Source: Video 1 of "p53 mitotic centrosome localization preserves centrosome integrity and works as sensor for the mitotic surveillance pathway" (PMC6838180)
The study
The authors work on the pool of p53 that is found at centrosomes during mitosis in human cells. They reduce p53, or interfere with its centrosomal localization in other ways, in nontransformed and tumor cells, then examine centrosomes and follow living cells by time-lapse.

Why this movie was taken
It is the control recording for the live imaging of mitotic cells. The cells are hTERT-immortalized human dermal fibroblasts (HFs), nontransformed, transfected with a universal negative control siRNA (CTRi). There is no fluorescent marker: the image is grey-scale transmitted light (called phase-contrast in the video legend, DIC in the methods), 40x objective, 37 °C and 5% CO2. Single panel. Images were taken every 6 min; the printed clock runs from 0 min to 143 min in the usable frames. Scale bar 10 µm. The field of view differs between the first and last frames.

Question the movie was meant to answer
How do control fibroblasts behave around mitosis, what becomes of a cell that enters it, and how long does this take?

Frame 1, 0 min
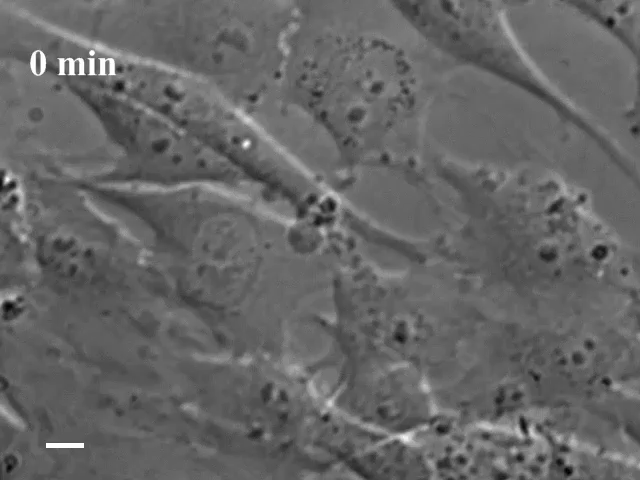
These are nontransformed human dermal fibroblasts, immortalized by hTERT, which keeps their telomeres long enough for continued division. They adhere to the dish through actin-anchored contacts and spread into thin, overlapping sheets and spindles. In an ordinary division, a fibroblast arrives with duplicated DNA and two centrosomes, condenses its chromosomes, loosens its adhesions and rounds up. The nuclear envelope breaks down, the centrosomes organize a bipolar spindle, and once all kinetochores are attached the checkpoint permits anaphase, cytokinesis and respreading. The study asks whether p53 at mitotic centrosomes matters to this sequence; these cells received control siRNA, so p53 should be at its normal level and they set the baseline for outcome and timing. Neither p53 nor centrosomes are labelled, so only cell shape, nuclei and perhaps chromosomes can report progress.

At the start the visible cells look interphase: they are flat or elongated, and none has rounded up. In the close-up, a spread cell has a pale nuclear region with a traceable border and dark internal bodies, probably nucleoli, suggesting that its envelope is intact. A second rounded outline abuts it, which could be a lobe, a second nucleus or an overlapping neighbour. Early prophase cannot be excluded without a DNA marker. The small granule-capped sphere nearby is too small for a rounded mitotic fibroblast and is probably a bleb or cell fragment.

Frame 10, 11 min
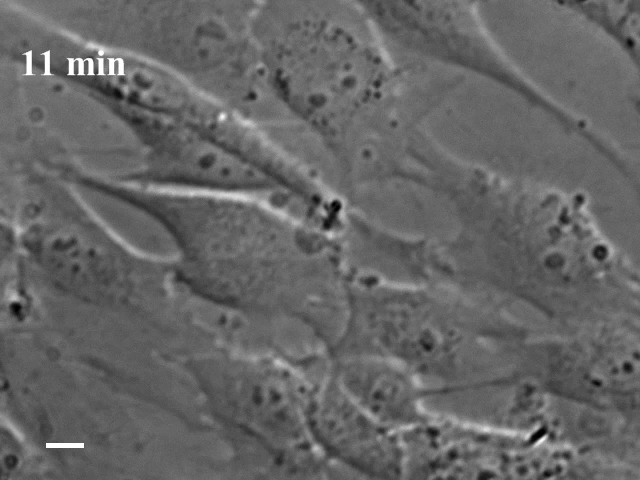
The spread cell with the pale nucleus is probably entering mitosis, passing through nuclear envelope breakdown. Its nuclear border and dark internal bodies, traceable at the start, were faint and finely granular by 5 min. By 11 min no continuous border remains, only a mottled centre. Focus shifted somewhat, but neighbouring cells still show distinct dark nucleoli, so defocus alone is an unlikely explanation. The earlier "interphase" reading of this cell was therefore probably wrong: late prophase fits better.

Over the same interval the cell draws in its margins. A smooth, concave edge opens a clear gap from the neighbour on its left, and its lower border becomes sharper. This suggests that it is thickening and beginning to retract, though it is not yet round. In other adherent cells, CDK1 activity drives lamina disassembly, nucleolar dispersal and adhesion remodelling, while RhoA-driven actomyosin contraction rounds the cell. The same programme is probably acting here. Chromosomes and spindle cannot yet be distinguished.

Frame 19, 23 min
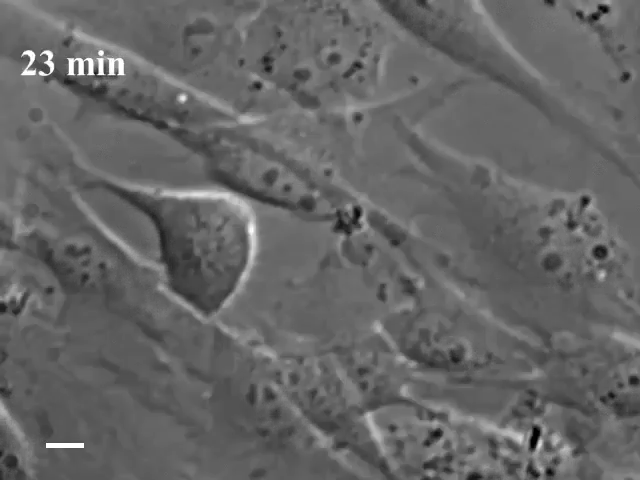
The cell has committed to mitosis and is now probably in prometaphase. It pulls in its right side first, shrinking from roughly 45 µm across at 11 min to about 30 µm by 17 min and 25 µm by 23 min, so most of the retraction is early. The bright halo and darker body mean it is thickening as it narrows. It is still a teardrop, held by a long tail toward the upper left and a pointed lower corner, so adhesions are released unevenly; in other adherent cells, persistent integrin contacts and retraction fibres guide spindle orientation and later respreading.

Short dark threads, hinted at by 17 min and clearer at 23 min, lie around a paler centre with no nuclear border. These are probably condensed chromosomes being captured by spindle microtubules. No metaphase plate is visible, and the spindle poles cannot be seen. The granule-capped sphere stays behind as the cell withdraws, so it is not a part of this cell that moves with it.

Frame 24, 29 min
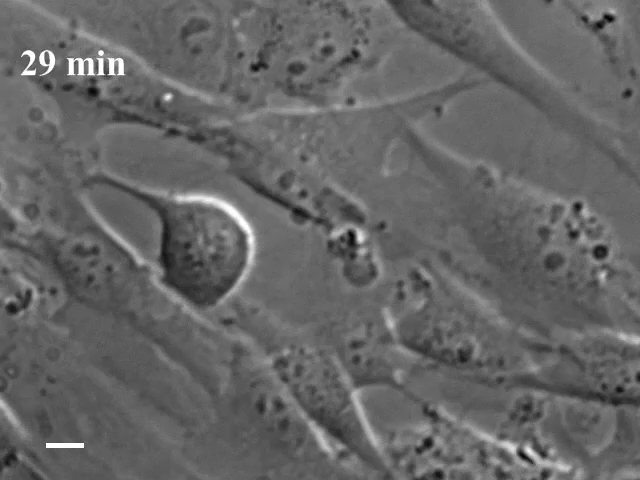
The cell is still in early mitosis, probably prometaphase, and is finishing its rounding. Its width barely changes, from about 25 to 24 µm, while the pointed lower corner pulls in and becomes blunt, shortening the body from roughly 33 to 29 µm. The free right side bows into a smooth arc with a thick halo. This shape suggests that cortical tension, probably from RhoA-driven actomyosin working against rising internal pressure, now dominates over the remaining adhesions. The upper-left tail persists but is thinner, so the cell keeps one anchor, and its lower-left side still abuts a neighbour.

The dark threads seen at 23 min now look like scattered grains through the centre, with no nuclear border and no plate. Chromosomes may still be congressing, but a thicker cell and a changed focus also blur them, so the loss of threads does not mean decondensation. There is no sign of anaphase about 18 min after the probable envelope breakdown, compatible with an unsatisfied spindle checkpoint.

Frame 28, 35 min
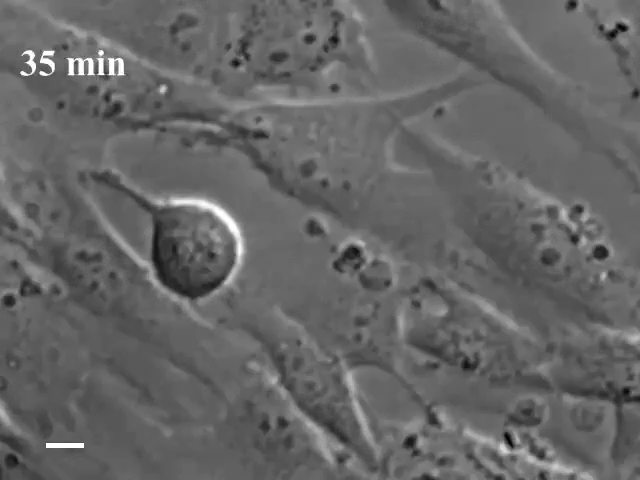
The cell has nearly completed mitotic rounding but probably remains in prometaphase. Its long axis shortens from about 30 to 26 µm while its width stays near 24 µm, and the blunt lower corner is absorbed into an almost circular outline. Cortical actomyosin tension has probably spread nearly evenly around the body. The broad base of the upper-left tail has also been drawn in, leaving a thin, dark strand with a sharp junction: one adhesion still resists rounding, and the body has shifted slightly toward it.

Coarse dark clumps are scattered through the centre, compatible with condensed chromosomes, but there is no plate or separation into two sets. A plate viewed face-on could be missed, and image smoothing limits this reading. About 24 min after probable envelope breakdown, anaphase is not apparent.

The interphase neighbour above remodels its edge, pulling back several micrometres and leaving the granule-capped sphere and a smaller body behind, which supports reading the sphere as detached material.

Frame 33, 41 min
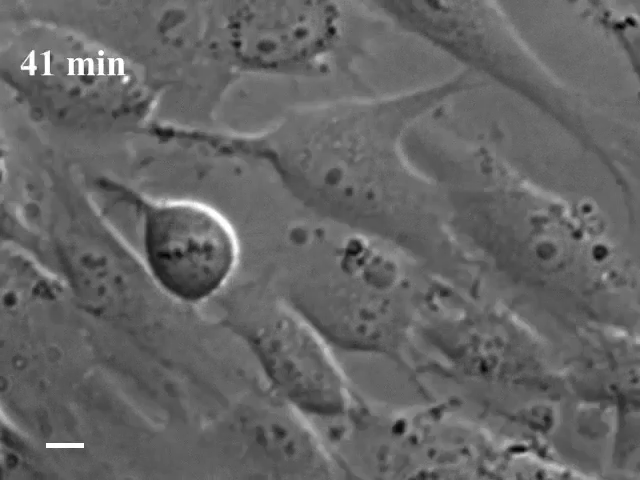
The cell has gathered its chromosomes at the spindle equator and is now in late prometaphase or early metaphase. The scattered clumps of 35 min are replaced by a dark, ragged band about 15 µm long across the middle of the cell, most likely a plate seen edge-on. Its bipolar spindle, itself invisible, should therefore lie roughly perpendicular to the band. In other cells, motor-driven congression and kinetochore-microtubule attachment produce this alignment. It appears here between two frames, so it was either quick or an existing plate turned into side view.

The band is uneven, and a few small dark bodies lie below it: perhaps late-aligning chromosomes, perhaps granules. It remains single, so anaphase has not begun about 30 min after probable envelope breakdown. The body holds its size, near 24 by 25 µm, while the anchoring tail shortens and fine strands, probably retraction fibres, show at its base.

Above, an interphase neighbour narrows part of its sheet into a thin cord as gaps open around it, through ordinary edge retraction.

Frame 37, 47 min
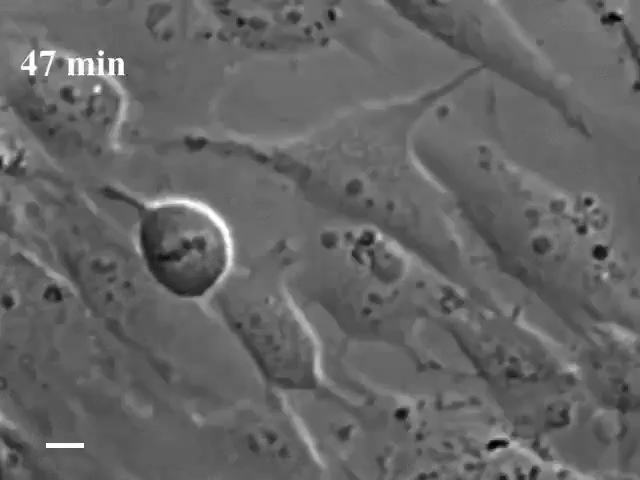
The cell is probably in metaphase, holding its chromosomes at the spindle equator without separating them. The dark band is still single and about 14 µm long. Its clumps now join more closely, and the small bodies below it are no longer distinct. This fits the last chromosomes reaching the plate, though smoothing in this frame could also erase small bodies or merge clumps. The band's persistence favours true alignment over a chance view at 41 min. It tilts slightly more, so the spindle may be rocking, as dynein pulling on astral microtubules does in other cells. About 36 min after probable envelope breakdown, the absence of anaphase is compatible with the checkpoint still waiting for attachments or having only just been satisfied.

The rounded body keeps its size, while its anchoring tail shortens from roughly 15 to 12 µm. Interphase neighbours keep migrating: the cell above moves away from its thin cord, and the spindle-shaped cell beyond it retracts its tail by about 20 µm.

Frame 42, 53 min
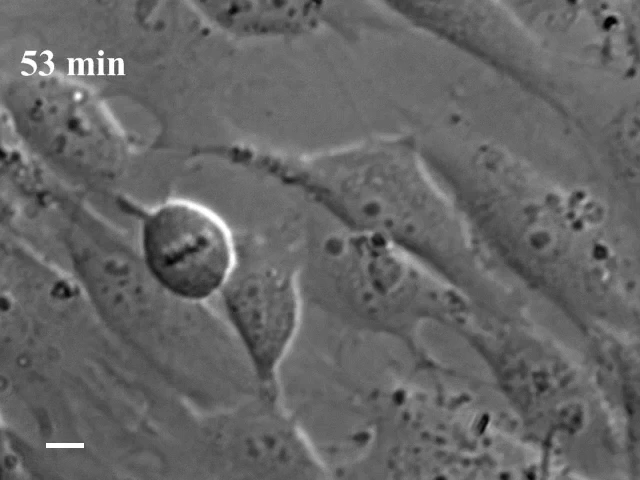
The cell is now in clear metaphase, with its chromosomes aligned at the spindle equator and still held together. The uneven band of 47 min has become a straighter, more compact bar about 12-13 µm long and only 2-3 µm thick, with no stray bodies beside it. The sharper image accounts for some of this, but the straightening supports a true plate seen edge-on. Balanced kinetochore-microtubule pulling from two poles, probably helped by chromosome-arm ejection forces, would produce it; the poles themselves remain invisible. The plate is single about 42 min after probable envelope breakdown, so anaphase has not visibly begun, and whether the checkpoint is satisfied cannot be seen.

The cell stays rounded while its anchoring tail shortens from about 12 to 9 µm.

Interphase neighbours remodel faster: the cell above withdraws its thin cord by over 20 µm, and the cell below tapers its broad rear into a point, probably by adhesion release and actomyosin contraction.

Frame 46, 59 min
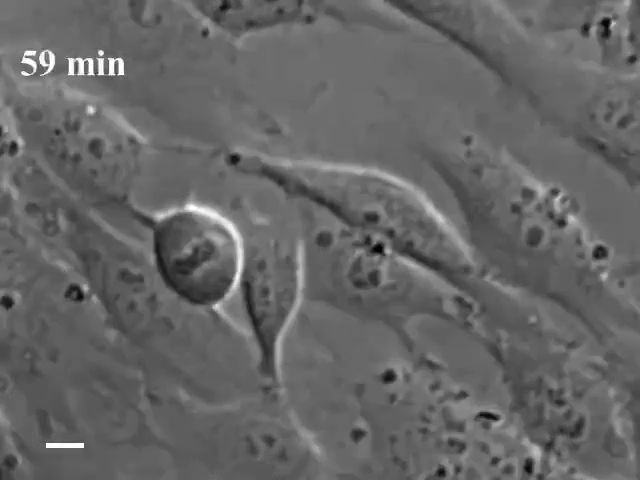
The cell is probably just starting anaphase, about 48 min after the probable envelope breakdown. The compact 2-3 µm bar of 53 min has become a broader figure, about 12 µm long and 5 µm thick, with two uneven dark edges roughly parallel to the old plate and a paler strip between them. If these are the two sister sets, the checkpoint has been satisfied: APC/C-Cdc20 would have driven securin and cyclin B destruction, letting separase cut cohesin so that kinetochore microtubules can pull the sisters apart. A plate tilting out of side view could look similar, and image smoothing blurs the edges, so wider separation is needed to confirm this. The cell is still round, without clear elongation or a furrow, so cytokinesis has not visibly begun. It shifts about 3 µm, still tethered by its tail.

Interphase neighbours keep contracting: the cell above pulls in its broad corner to become a smooth spindle, and the one beside the mitotic cell narrows, opening a gap between them.

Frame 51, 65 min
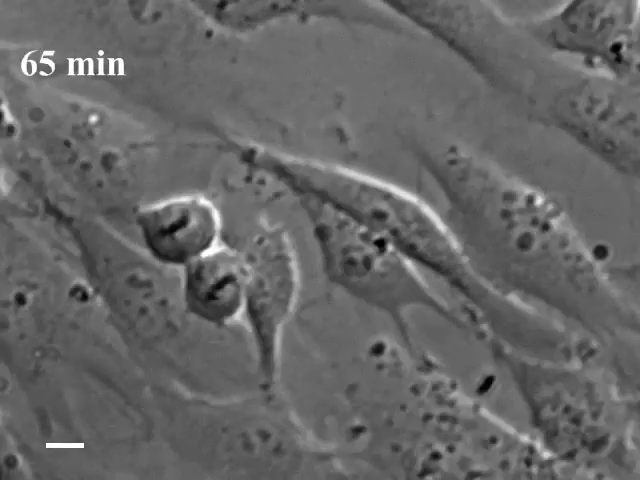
The cell has segregated its chromosomes and cleaved almost completely into two, which confirms the tentative anaphase reading at 59 min and places anaphase onset between 53 and 59 min. Two compact dark bars, each about 8-9 µm long and parallel to the old plate, now lie some 20 µm apart, one in each rounded daughter. This is late anaphase or telophase, about 54 min after probable envelope breakdown. Such separation in 6 min probably combines kinetochore-microtubule shortening with spindle elongation.

The daughters are similar in size, about 15-19 µm across, and meet at a narrow waist between the bars. In other animal cells, the central spindle activates RhoA at the equator, and an actomyosin ring constricts there; that is probably what happened here. A bridge may remain, so abscission cannot be claimed. Small bulges on the lower daughter may be cortical blebs. The thin anchoring tail is no longer distinct, but neither daughter has respread.

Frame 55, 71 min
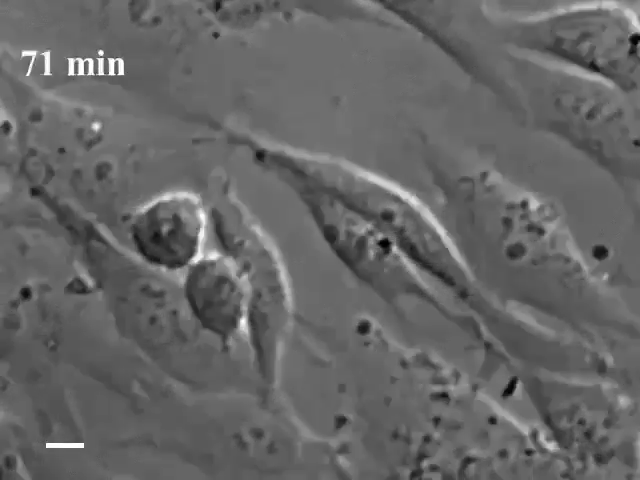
The daughters are probably moving through telophase, dismantling their mitotic chromosomes about 60 min after probable envelope breakdown. The sharp dark bars of 65 min have given way to diffuse, mottled patches in both cells. In other cells, falling CDK1 activity and phosphatases such as PP2A let chromatin decondense as membranes and lamina reassemble around it. That is probably under way here, but this frame is heavily smoothed and no new nuclear border is visible, so nuclear reformation is not established.

The daughters' centres separate slightly, from about 18 to 21 µm, and their contact stays narrow. A midbody bridge cannot be resolved, so abscission remains undecided. The upper daughter stays nearly round, while the lower one elongates to about 15 by 20 µm with a short point at its far end, perhaps a retraction fibre or the first sign of respreading. Neither has flattened.

The interphase neighbour beside them now has a narrow process reaching past the upper daughter, and the cell beyond it has withdrawn a side projection, so ordinary edge remodelling continues.

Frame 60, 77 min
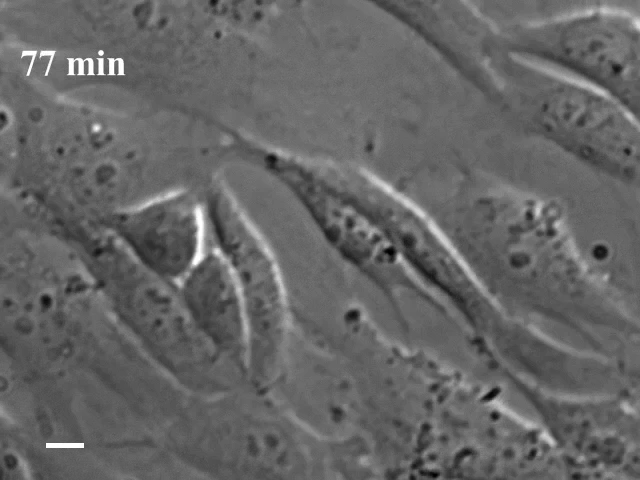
The daughters are leaving mitosis and respreading, about 66 min after the probable envelope breakdown. The nearly round upper daughter is now an angular wedge, reaching toward the upper left, where the mother kept its last anchoring tail. The lower daughter lengthens from about 20 to 30 µm and tapers at the end that bore a short point at 71 min, so that point now looks like an early sign of respreading. Both bodies are paler, with a reduced halo along much of their edges, as expected if they are thinning. In other adherent cells, falling CDK1 activity relaxes the rounded cortex and lets integrin adhesions and Rac-driven protrusion rebuild, often along retraction fibres; that is probably happening here.

Both interiors are evenly granular, without bars or clumps even in this sharper frame, which supports chromatin decondensation, though no nuclear border is visible. The daughters still meet at a narrow point, so abscission remains undecided.

The interphase neighbour beside them smooths its ragged margin into a slender crescent.

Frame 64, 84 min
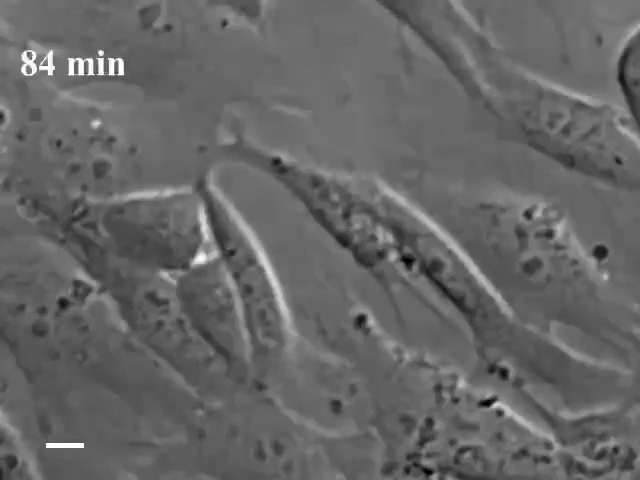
The daughters keep respreading about 25-31 min after anaphase onset, and the upper one leads. It widens from about 23 to 30 µm, mainly on the side where the mother kept its last anchor, which supports reuse of an old adhesion site. The halo fades along both daughters' free edges as they flatten, probably through Rac-driven protrusion and new integrin adhesions. The lower daughter keeps its length but broadens its blunt end facing its sister. Their facing ends remain close, so a midbody bridge could be hidden and abscission is still undecided. Smoothing prevents any reading of nuclear reformation.

The interphase spindle cell above loses roughly 20-25 µm of its thin leading or trailing process, leaving small fragments nearby, as in tail retraction.

At the edge of the field, a spread cell withdraws its long tip by about 30 µm, and a smooth, dark, haloed arc replaces it. This may be a second cell rounding for mitosis, but too little is visible to exclude simple retraction.

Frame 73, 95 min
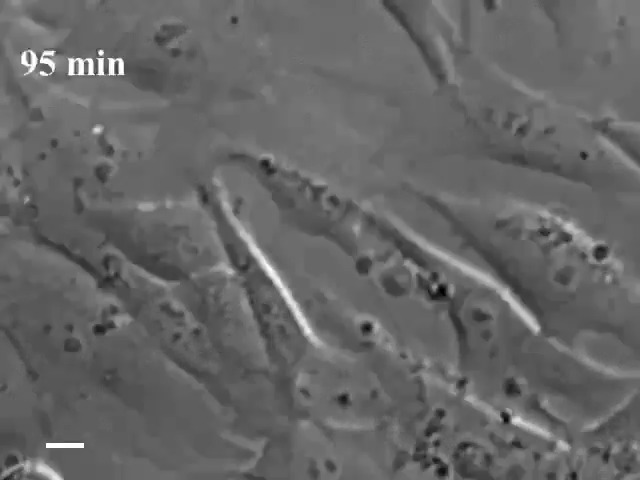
The daughters have spread until they are almost as flat as the interphase sheet, 36-42 min after anaphase onset. Most of the change came by 89 min: the brilliant gaps between the sisters and their crescent-shaped neighbour dim and close, as the upper daughter fills the gap and widens from about 30 to nearly 40 µm. New adhesions and Rac-driven protrusion probably sustain this. Both interiors stay granular without a definite nuclear border. A thin seam now separates the sisters, so they remain in contact and abscission is undecided.

The central interphase spindle cell moves its nucleus toward its broad end: a probable nucleolus travels about 17 µm, further than the nearby granules, perhaps by actomyosin and microtubule-motor forces. Two rounded bodies lie clear along its concave edge. They are most likely the sphere and smaller body left behind by a retracting cell at 35 min, which this cell has since covered or carried, rather than new blebs; the dark granules that capped the sphere have moved ahead with the cell.

The arc at the field edge is gone by 89 min, so transient retraction now fits better than mitotic rounding, although the cell may have left view. A haloed, curved edge appears in the opposite lower corner, too incomplete to classify.

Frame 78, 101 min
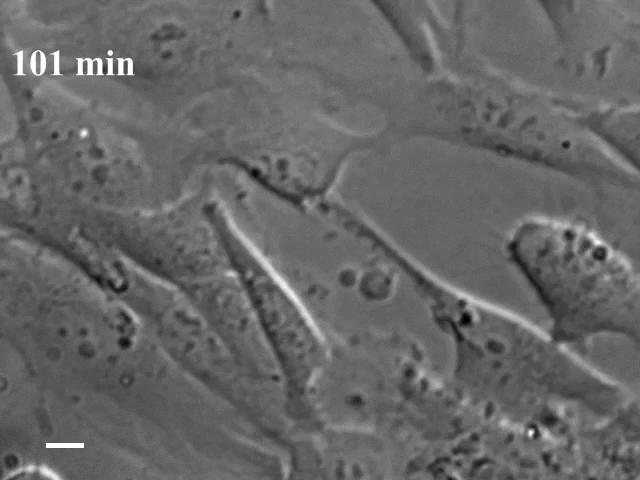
The interphase fibroblasts make the largest move of this interval, while the daughters hold their spread shape. The vesicle-rich cell near the field edge pulls its thin front back by roughly 25-30 µm into a blunt, haloed margin and opens a wide gap, probably because its adhesions gave way under stored actomyosin tension. Its thickening alone does not indicate mitotic rounding.

The central spindle cell shifts its body forward again: its probable nucleolus and dark granules now travel together, about 10 µm, whereas at 95 min the nucleus led. Its rear narrows to a thin cord, as in rear retraction during migration. The two rounded bodies fail to follow it and are left clear of its edge, much as another withdrawing cell left them at 35 min. This supports reading them as detached cell fragments or debris that cells pass over, not as parts of this cell.

The sisters, 42-48 min after anaphase onset, stay flat and granular with a thin seam between them. No nuclear border is definite even in this sharper frame, so nuclear reformation and abscission remain unproven. Their crescent neighbour draws its upper tip back by several micrometres.

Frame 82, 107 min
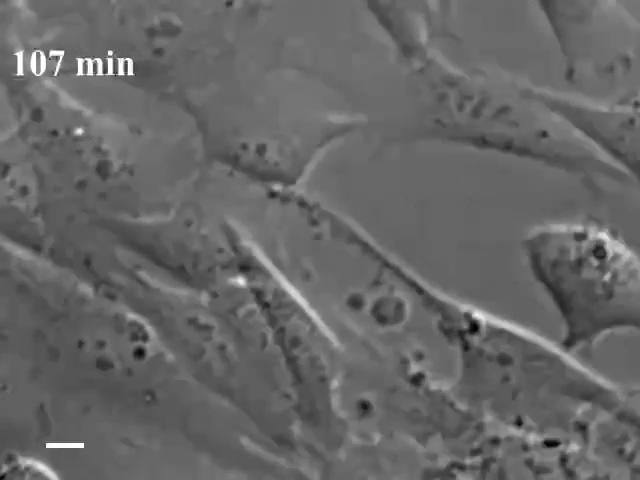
The fibroblasts keep remodelling as interphase cells, with slower and smaller moves than at 101 min. The cell that retracted near the field edge draws its blunt tip back only about 4-5 µm more, so most of its stored tension has probably been released. The central spindle cell also slows: its probable nucleolus and dark granules shift about 3-4 µm. The cell above it moves its granules about 7 µm away and pulls in a corner, widening the gap, while a cell at the upper edge extends a tapered tip by roughly 10 µm.

The two rounded bodies move together by about 7 µm, more than the spindle cell itself, so they are not fixed to the dish; they may be loose, or carried by a thin lamella or tether. The sheet around the sisters slides the same way: the nucleus of the neighbour beside them shifts about 3-4 µm.

The sisters, 48-54 min after anaphase onset, remain spread, and neither re-enters rounding. Their crescent neighbour withdraws its upper tip by about 6 µm. A bright spot marks their seam, but smoothing hides finer detail, so abscission and nuclear reformation remain unproven.

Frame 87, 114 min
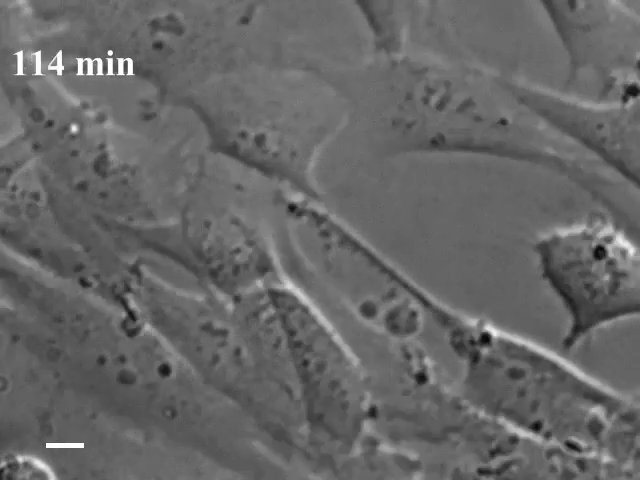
The sisters remain spread and in contact, 55-61 min after anaphase onset, and neither rounds again. This sharper frame separates them better: a bright, angular seam divides a compact, mottled upper daughter from a pale, mottled lower one, which is squeezed into a narrow wedge between the darker, bright-rimmed crescent neighbour and the cell on its other side. Their facing margins may have thickened slightly, though focus contributes. Neither has a definite nuclear border, and the seam could still hide a midbody bridge, so nuclear reformation and abscission remain unproven.

The interphase cells keep migrating. The central spindle cell advances about 5 µm, its probable nucleolus and granules together, and its rear cord follows by some 6 µm, as expected if actomyosin pulls the rear forward. The two rounded bodies travel about 4 µm the same way, beside a faint curved edge; carriage in or on a thin lamella now fits better than loose debris.

The large cell at lower left shifts its probable nucleoli about 7 µm the same way and the neighbour beside the sisters about 4 µm, so this part of the sheet moves together, while the granular cell above moves its granules 6-11 µm the opposite way. The previously retracted cell barely moves, so its recoil is nearly spent.

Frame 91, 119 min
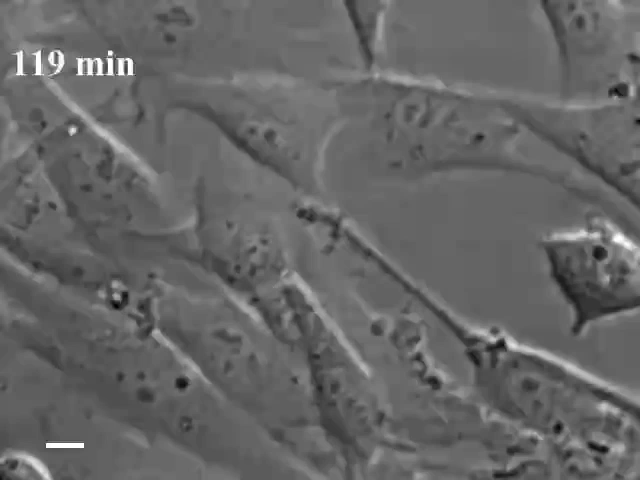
The sisters, 60-66 min after anaphase onset, remain spread and adherent and are carried along with the surrounding sheet. The granular centres of both shift about 4 µm in the same direction as the nucleus of the neighbour beside them, so their spacing stays near 16 µm and neither visibly slides past the other. The lower daughter is most likely the compact, granule-rich body next to the upper end of the crescent neighbour's bright rim; the crescent neighbour moves further, about 7 µm, and begins to draw away from it. A bright margin appears along the sisters' lower-left side as a gap opens there. The bright transverse seam of 114 min is lost; overlapping margins could do this, but heavy smoothing could too, so it does not show fusion. Neither sister rounds, and abscission and nuclear reformation remain unproven.

The cell to their upper left replaces its diffuse lamella with a straight, bright edge, opening a gap, probably as adhesions release and actomyosin pulls the margin taut. The central spindle cell advances about 4-5 µm, its probable nucleolus and granules together, and its rear thins further. The two rounded bodies move the same way; the larger keeps its size, but a chain of dark granules now lies against it and makes its outline irregular. The previously retracted cell draws in its lower spike by about 3 µm.

